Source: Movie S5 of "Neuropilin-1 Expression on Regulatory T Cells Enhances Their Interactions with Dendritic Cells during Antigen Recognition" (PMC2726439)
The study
The authors film mouse T cells together with immature dendritic cells (iDCs) in culture, compare how regulatory T (Treg) cells and naive helper T cells interact with iDCs, and test which surface molecules matter.

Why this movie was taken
It is the antibody-treated condition in a test of the surface receptor Neuropilin-1 (Nrp-1); a companion movie shows an isotype control antibody. Freshly isolated CD4+CD25+ Treg cells from mouse spleen were cocultured with iDCs grown from mouse bone marrow, with no antigen added. Cells were first treated with an Fc receptor-blocking antibody, then with anti-Nrp-1 (10 µg/ml), which stayed present during filming at 37°C. Single panel, differential interference contrast (DIC), no fluorescent marker; the two cell types are told apart by size and morphology (dendritic cells are generally the larger). 40x objective, one image every 10 s for 20 min, starting about 5 min into observation; playback is 60-fold accelerated. The view is a crop of a larger field. No scale bar or clock.

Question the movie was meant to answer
How do Treg cells and iDCs contact each other, and for how long, when anti-Nrp-1 is present?

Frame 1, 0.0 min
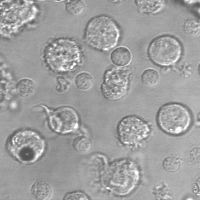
Two kinds of immune cell share this culture: immature dendritic cells (iDCs), which sample their surroundings with mobile membrane veils and dendrites, and smaller CD4+CD25+ Treg cells, which scan those surfaces. A T cell that finds adhesive ligands or a recognised peptide-MHC slows and flattens against the dendritic cell; otherwise it detaches and moves on. With no antigen added, lasting contact would depend largely on adhesion molecules, perhaps helped by self-peptide recognition. In other work, mouse Treg cells carry abundant Nrp-1, and Nrp-1 on T cells and dendritic cells can bind homophilically. The antibody tests whether that bond prolongs contact.

About 5 min into observation, most of the small, round, presumptive Treg cells lie apart from iDCs and show no polarised, crawling shape. One sits between a large smooth cell and a granular one, and another lies beside a slender process of an iDC that extends a second, curved process from its opposite side. A single frame cannot separate adhesion from chance proximity. The lower iDC spreads a broad veil, so some iDCs are probably actively probing. Other large cells are rounded, and one holds a big vacuole-like inclusion; their identity and health are uncertain by shape alone.

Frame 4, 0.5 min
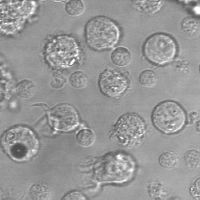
The two-process iDC is reshaping its surface within seconds, and the gap to its small neighbour, a presumptive Treg cell, narrows. The iDC keeps its curved process while a thin veil with straight edges spreads below it, probably driven by actin assembly. On the opposite side, the short process and the small cell end up closer to the iDC body. This cell moves against the leftward drift shared by many loose cells, so the approach is probably real. The process may be retracting and pulling it in, but the small cell stays round, with no flattening or crawling shape to show firm adhesion.

The lower iDC loses its curled fold and extends several finger-like ridges plus a separate stalk, supporting active probing. The centrally placed small cell stays beside the smooth large cell, while the granular cell below rounds up and a narrow gap opens. Thirty seconds is too short to judge whether Nrp-1 blockade shortens contact.

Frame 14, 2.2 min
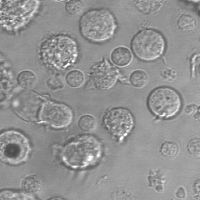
The two-process iDC and its presumptive Treg neighbour have separated. The iDC's short process reaches the small cell until about 1.3 min, then shrinks back, and a clear gap is open by 1.7 min. The T cell stays round throughout, so this was probably weak tethering at a process tip rather than a spread, synapse-like contact. The earlier suggestion that retraction was drawing the cell in has not held up. The iDC meanwhile sends another process to or near the vacuole-containing cell at about 0.8 to 1.2 min, pulls it back, and spreads a broad, thin veil from the side away from the T cell, so it has not stopped probing.

The central small cell stays in place as its smooth large neighbour moves off, and the granular cell comes up to or very near it. That cell has sprouted spiky processes, one reaching toward another small cell, which supports its being an iDC. The lower iDC withdraws its stalk and ridges and rounds up, its body now close to the released T cell.

Contacts here turn over within minutes, as expected if Nrp-1 blockade weakens adhesion, but only the control can show that the antibody is responsible.

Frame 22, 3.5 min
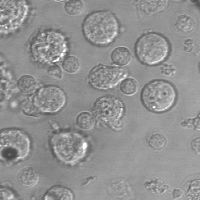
The iDCs keep redirecting their probing, and presumptive Treg cells pass between them. The T cell released by the two-process iDC touches the lower iDC's edge at about 3.0 min, is clear of it by 3.4 min, and then lies beside the granular iDC to its right. That iDC has replaced its pointed tail with a ruffled veil spreading near the T cell, probably through new actin assembly. The touch on the lower iDC lasted under half a minute, fitting a contact that never consolidated.

The central spiky iDC withdraws its spines and elongates, pushing a blunt front between two small cells. It stays against or very near the upper one throughout and now borders the lower one too, so not every association is fleeting. Both T cells remain round, without obvious flattening, so close contact alone does not show firm adhesion.

The two-process iDC largely withdraws its broad veil. A different presumptive Treg cell, which had lain between the large granular cell and the central iDC, now sits against the large granular cell. Drift may help bring cells together, and Nrp-1's contribution still depends on the control.

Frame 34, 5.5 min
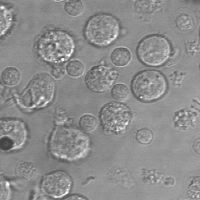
The iDCs cycle through rapid protrusion and retraction while T-cell contacts remain loose. The two-process iDC rebuilds its veil, reversing the earlier withdrawal: from about 3.9 to 4.2 min it opens a broad sheet with a thick rim, which then folds into a scoop-like pocket. The actin-driven sheet probably samples fluid and surfaces, but it holds no T cell, and a small cell that lay along its outer side is clear of it by 5.5 min.

The lower iDC grows branching dendrites that arch toward a presumptive Treg cell by 4.9 min, then collapse to a tuft. That T cell, the two-process iDC's first partner, lingers at the granular iDC's edge and then, from about 5.0 min, against the lower iDC's body, so it passes from one iDC to the next. The granular iDC also retracts its veil and rounds up.

The central iDC withdraws its front. The upper T cell comes free at about 3.9 min, after roughly two minutes of contact, while the lower one stays close. Both remain round, so proximity outlasts any visible consolidation; loss of the iDC's protrusion may itself end contact, independently of Nrp-1 blockade.

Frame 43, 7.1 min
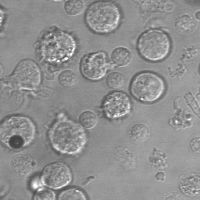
The central iDC reaches again for the presumptive Treg cell it had released, so a lost contact is not necessarily final. It ruffles its upper surface by 6.1 min, elongates beside that T cell at 6.4 to 6.6 min, then rounds up around a curved fold and by 7.1 min sends a short process to the T cell's edge. The iDC is the active partner, probably through local actin assembly; the T cell stays round and does not flatten. The other T cell stays close below, moving with the iDC, although shared drift could account for this.

The two-process iDC opens its scoop, grows fine processes by 6.4 min, then spreads a thin veil below its body, with no T cell held.

The lower iDC condenses its tuft into one knob, yet a T cell stays at or very near its margin throughout. Loss of dendrites therefore need not end proximity, which weakens my earlier suggestion. Under Nrp-1 blockade, repeated and lingering associations persist here without visible consolidation.

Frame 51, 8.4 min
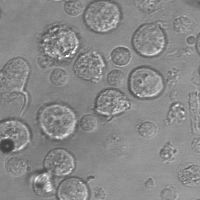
The iDCs make and lose T-cell contacts mainly by remodelling their own surfaces. The central iDC's short process broadens into a ruffled, arching extension that reaches the upper presumptive Treg cell by 7.7 to 7.9 min, probably through actin assembly. It then withdraws, and by 8.4 min narrow gaps separate the iDC from both T cells. The renewed contact lasted about a minute, with no flattening of the T cell.

The lower iDC draws its knob into a cone, then resorbs it and becomes smooth and round. Its long-standing T-cell neighbour remains against or very near it until about 7.9 min, but is clear by 8.4 min. Meanwhile the granular iDC becomes angular and extends a process to or near that same T cell at 8.2 min, then loses this reach. This suggests serial encounters without firm capture, consistent with Nrp-1 blockade but not proof of its effect.

The two-process iDC consolidates its fringe into a curved, veil-like extension holding no T cell.

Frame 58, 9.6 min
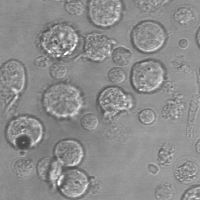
The central iDC moves off from one presumptive Treg cell and re-engages the other. It travels upward more than its neighbours, leaving the lower T cell behind, so their earlier joint motion was probably not a firm tether. Rounded and compact at about 9.1 min, it lies close to the upper T cell, meets its edge by 9.4 min, and at 9.6 min sends a short process over the T cell's near shoulder and another, tail-like process to the opposite side. The T cell stays roughly round, so this is still a probing touch. This pair has now made several contacts, so Nrp-1 blockade does not prevent re-encounter.

The lower iDC roughens with short projections, nears or briefly touches its former T-cell neighbour around 9.2 min, then leaves a clear gap. The granular iDC turns its pointed process into broad ruffles without reaching that T cell.

The two-process iDC folds its curved veil into a narrow, straight process, probably through actin disassembly or contraction.

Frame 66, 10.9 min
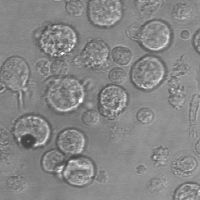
The central iDC loosens its hold on the upper presumptive Treg cell without leaving it: it pulls its process off the T cell's shoulder, sends a broad ruffled tail the opposite way by 10.1 to 10.3 min, then rounds up, staying within a very narrow gap of about a tenth of a T-cell diameter. The contact loosened as the iDC reorganised its surface, without clear T-cell flattening.

A smooth, round cell beyond that T cell grows a fine, hooked process from about 10.1 min, which becomes a looped veil, so it is probably also an iDC. The two-process iDC thins its process into a long thread reaching to or near the vacuole-containing cell by 10.4 min, then replaces it with short prongs, probably through rapid actin turnover.

The granular iDC swaps its ruffles for a basal tuft and ends beside, perhaps touching, the T cell near the lower iDC.

In a persistent three-cell cluster, a thick fold between two members shrinks while a ridge appears across one. Their identities are uncertain, so this cannot count as stable Treg–iDC contact.

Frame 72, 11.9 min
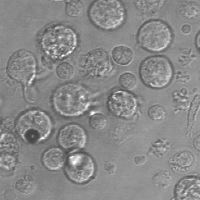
The lower iDC takes up again with the presumptive Treg cell it had lost, just as the granular iDC gives that cell up. The T cell lies against the granular iDC at 11.1 min, but a gap opens by 11.4 min. From 11.3 min the lower iDC sends out a spray of fine processes, probably actin-based, and one thick tip is at or very near the T cell's shoulder from then until 11.9 min. The T cell stays round, so again the iDC does the reaching and no spread contact follows. Partner exchange within a minute fits weak adhesion under Nrp-1 blockade, without proving its cause.

The central iDC meets the upper T cell's edge again at 11.1 to 11.8 min, even as it draws into a long tapered tail by 11.3 to 11.4 min and resorbs it into a frayed edge. Here an iDC reshapes itself without losing its T-cell neighbour. The two-process iDC turns its prongs into a looped veil, while the smooth cell resorbs its own.

In the three-cell cluster, the largest cell shifts its ruffling toward the upper member, so it is probably an iDC. Two members are clearly larger than the presumptive Treg cells, so their persistence may reflect iDC–iDC adhesion. The smallest is only slightly larger than a T cell, so it could be either type.

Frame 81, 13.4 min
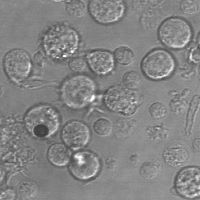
The lower iDC lets go of its presumptive Treg neighbour and turns its probing toward the granular iDC. A thin strand still reaches the T cell's shoulder at 12.1 min, but by 12.4 min it has gone and the round T cell is clear, so this renewed touch lasted about a minute at most. The iDC draws its spray of processes into a thick knob by 12.8 min, then by 13.4 min sends a short bridge to or near the granular iDC and forked prongs that stop short of the T cell, probably by rapid actin turnover.

The central iDC condenses into an angular body with a T cell close against each side. The right one is its long-standing upper neighbour. The left one, which earlier sat against the large granular cell, arrives along with a general rightward drift, so this meeting may be passive. The granular iDC swells out a lobe and reabsorbs it, while the T cell above stays at its margin.

The two-process iDC swings its looped veil sideways into long, thin processes that approach the lower iDC. Under Nrp-1 blockade, some T cells linger, but none visibly flatten.

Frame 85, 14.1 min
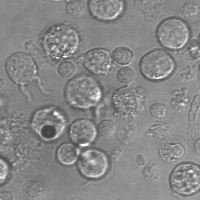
The central iDC lets one presumptive Treg cell go and keeps the other, so two simultaneous neighbours end differently. It rounds up from its angular shape, and the left T cell slides away, clear by 13.9 min; a thin extension above that cell shrinks to a small ruffle. This T cell moves against the rightward shift of the lower iDC, so shared drift alone cannot explain its departure. The right T cell stays at the iDC's margin, still round and without obvious flattening.

The granular iDC moves rightward while the T cell at its margin moves up and away, opening a narrow gap. The lower iDC withdraws its bridge and forked prongs by 13.8 min, then grows a hooked process that does not reach a T cell; the T cell it released now lies close beside the cluster's upper member. The two-process iDC shortens its long processes into two tails, probably by actin disassembly.

The three-cell cluster travels together, its interfaces sharpening into ridges, perhaps folded membrane or partly focus. This supports real adhesion among its members.

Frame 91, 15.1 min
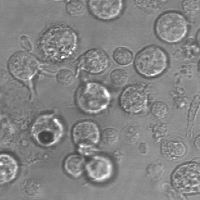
The two-process iDC and the central iDC reach the same presumptive Treg cell from opposite sides. The two-process iDC swings one process toward it, probably by actin-driven extension, and the tip is at or very near its edge by 15.1 min. This is the T cell that lately left the central iDC, not the two-process iDC's first partner. The central iDC tapers toward it from 14.3 min, then bends a forked process down beside it. The pursued T cell stays round, so being reached from both sides has not yet produced visible spreading.

The central iDC also loses its right-hand T-cell neighbour: a gap opens by 14.3 min, a thin strand spans toward it until about 14.6 min, and it is clearly separate by 15.1 min. That ends an association, touching or within a very narrow gap, held since about 9.4 min, the longest followed here.

The lower and granular iDCs make a brief bridge around 15.0 min.

In the three-cell cluster, a growing ruffle becomes a looped veil below the upper member, probably an iDC, as the bodies move apart. This fold still spans the gap, so the earlier sharp ridges were not stable, closely apposed junctions.

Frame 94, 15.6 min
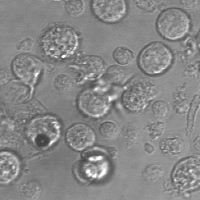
The two-process iDC abandons the presumptive Treg cell it had just reached: its looped process fades by about 15.5 min. By 15.6 min, a broad, thin veil with straight edges opens from its lower process, probably through a local switch in actin assembly. The central iDC's forked process reaches or nears the same T cell until about 15.3 min, then shortens and broadens into a ragged front, leaving a narrow gap. Access from two iDCs thus produced no lasting capture.

The lower iDC now ruffles strongly toward the granular iDC and spreads a veil to or across the T cell that earlier lay at the granular iDC's margin. That T cell's round outline is lost by 15.6 min, but overlapping membrane could explain this as well as flattening. The lower iDC's own former neighbour is a different cell, lying clear beside the cluster.

In the three-cell cluster, the upper member rounds up while the looped veil stays over the lower right member, so the veil probably belongs to that cell, not the upper one as I proposed. The two lower members increasingly overlap, perhaps at different heights.

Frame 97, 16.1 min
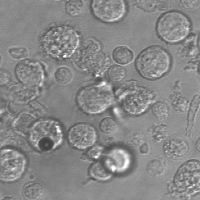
The presumptive Treg cell veiled by the lower iDC, the one from the granular iDC's margin, was overlapped by membrane, not captured. Its round outline is back by 15.8 min as the lower iDC pulls its veil in, so the loss of outline at 15.6 min was probably overlap rather than flattening. The lower iDC condenses its ruffles into a small knob, while the granular iDC opens a broad ruffle toward it, so these two keep probing each other.

The central iDC loses its ragged front, flattens and sends a lobe up beside the large granular cell, leaving the left T cell clear and round. Its opposite edge now lies near two other T cells, also round. The two-process iDC resorbs its long lower process between 15.8 and 16.1 min, probably by actin disassembly.

In the three-cell cluster, the two overlapping lower members slide partly apart, supporting different heights. The looped veil shrinks to a ragged tuft beside the upper member, so this association is mobile rather than fixed.

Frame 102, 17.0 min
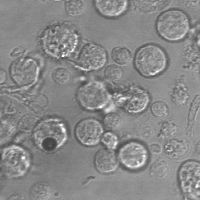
The former three-cell cluster settles side by side around a compact fourth body. The lower right member drops out from over its neighbour and comes into sharp focus, confirming that they lay at different heights. The ragged tuft gathers by 16.3 to 16.5 min into a small body with its own outline, at or very near all three. I treated it as membrane of a cluster member, but it may be a separate small cell or a detached lobe; its identity stays open.

The central iDC pulls in its lobe, rounds up and by 17.0 min extends a thin, straight process below the large granular cell. It holds none of the nearby round T cells. The lower iDC's side process ends near a presumptive Treg cell by 16.8 min, but cell drift contributes and the T cell stays round. Between these bodies, the granular iDC stretches ruffles toward the lower iDC, so iDC–iDC probing continues. The two-process iDC grows a long tail again, probably by actin assembly, reversing its recent resorption.

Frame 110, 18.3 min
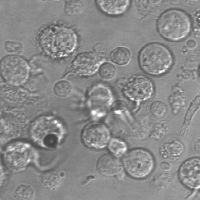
The lower iDC and granular iDC converge on the presumptive Treg cell between them, the same cell that has passed among these iDCs since leaving the two-process iDC. By 17.5 min the lower iDC elongates, extending one process to or near a cluster member and another over the T cell, which lies at its margin by 17.8 min. It then condenses the downward process into bright stubs and sprays fine processes from its far side. The granular iDC hooks a process around or over the T cell at 18.2 min, then shortens it to a tail, probably by rapid actin turnover. Folded membrane obscures the T cell's outline at 18.3 min, so flattening cannot be judged.

The central iDC stretches to two poles, its thin tail reaching or nearing the left T cell and its opposite end bordering two others; all three stay round. The two-process iDC trades its tail for a veil, then short frills. In the cluster, the compact body keeps its outline while moving with its neighbours, favouring a separate cell or detached lobe.

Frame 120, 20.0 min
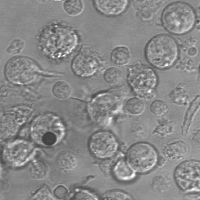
The lower iDC contacts two presumptive Treg cells without visibly capturing either. Its neighbour on the granular iDC's side regains a round outline by 18.7 min, so folded membrane, not flattening, probably hid it. This T cell stays at the iDC's margin until about 19.7 min, close to three minutes after the process first reached it; by 20.0 min it has shifted toward the granular iDC, with only a veil or narrow gap between it and the lower iDC. The granular iDC curls a process around its side near 19.5 min, then shortens it to a tuft. Meanwhile the lower iDC extends fine processes leftward, and one thread reaches or nears the other T cell.

The central iDC resorbs both poles and rounds up, leaving its T-cell neighbours clear. The two-process iDC regrows a long process, probably by actin assembly, but holds no T cell.

In the cluster, members rearrange in height and the compact body fades from view, so their adhesion remains mobile.

Under anti-Nrp-1, the followed contacts are mostly brief or loosely lingering. In the companion isotype-control field, small cells also stay round, yet some remain on iDCs for over ten minutes. The contrast therefore lies in duration rather than shape and fits weakened adhesion, but one field of each cannot establish it.

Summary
Immature dendritic cells (iDCs) sample their surroundings by continually building and withdrawing veils and processes. Presumptive Treg cells, identified only by small size and round shape, join or leave them. Lasting contact would need enough adhesion to hold a T cell once the iDC surface has moved.

Here the iDCs did most of the visible reaching. The two-process iDC lost its neighbour by 1.7 min. That same T cell then passed among other iDCs: it touched the lower one at 3.0 min, lingered by the granular one, stayed on the lower one from about 5.0 to 8.1 min, returned to each near 11 to 12 min, and lay against the lower one again from about 16.8 to 19.7 min. The central iDC touched another T cell for about two minutes, left it by 3.9 min, reached it at 7.1 to 8.2 min, and then stayed on or very near it from about 9.4 to 14.1 min; this T cell hardly moved all movie. A third T cell, reached from both sides at 15.1 min, was not captured. Membrane hid two different T cells, at 15.6 and 18.3 min, but each regained a round outline.

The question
Under anti-Nrp-1, Treg–iDC contacts are often touches by iDC processes, lasting from under half a minute to about a minute. Other side-by-side associations linger for two to nearly five minutes, and the same pairs meet again. Release by 1.7 min, partner exchange at 11.1–12.4 min and failed capture at 15.1–15.6 min show the short contacts; 9.4–14.1 and 16.8–19.7 min show lingering ones. In the companion isotype-control field, some small round cells stay on large cells for over ten minutes. No followed pair does so here. In other work, blocking Nrp-1 reduced long Treg–DC contacts, defined as over 400 s [PMC3839227].

The movie answers partly. It describes contact style and approximate duration, and the difference from the control fits weaker holding. But these are one crop of each condition, cell identity is unlabelled, overlap can mimic contact, drift moves cells, and contacts at the start or end are cut off. Counts from many pairs are needed.

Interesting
1. The presumptive Treg cells stay roundish and show no clear crawling, so iDC reach and drift may set encounter rate. Small cells on iDCs in the control are also mostly round, so round shape does not by itself show weak adhesion; poor substrate or cell condition could explain the lack of crawling. Label both cells, test viability, provide an adhesive substrate or chemokine, and track each cell type.

2. The iDCs switch between broad veils and thin processes within about a minute (long tail at 17.0 min, veil by 17.5 min, long processes again by 18.8 min in the two-process iDC). The switching is clear; alternating Rac- and Cdc42-driven actin assembly is a guess. Image F-actin with activity reporters for both GTPases, then inhibit each.

3. A cluster of three cells stays loosely together, though rearranging, from about 9 to 20 min despite the antibody. Two are clearly larger than T cells, so iDC–iDC adhesion may depend less on Nrp-1. The smallest is only slightly larger than a T cell, so it could also be a long T cell–iDC contact. My confidence is low, because identities are uncertain and neighbours drift together. Use a DC marker, three-dimensional imaging, the isotype control and integrin blockade.

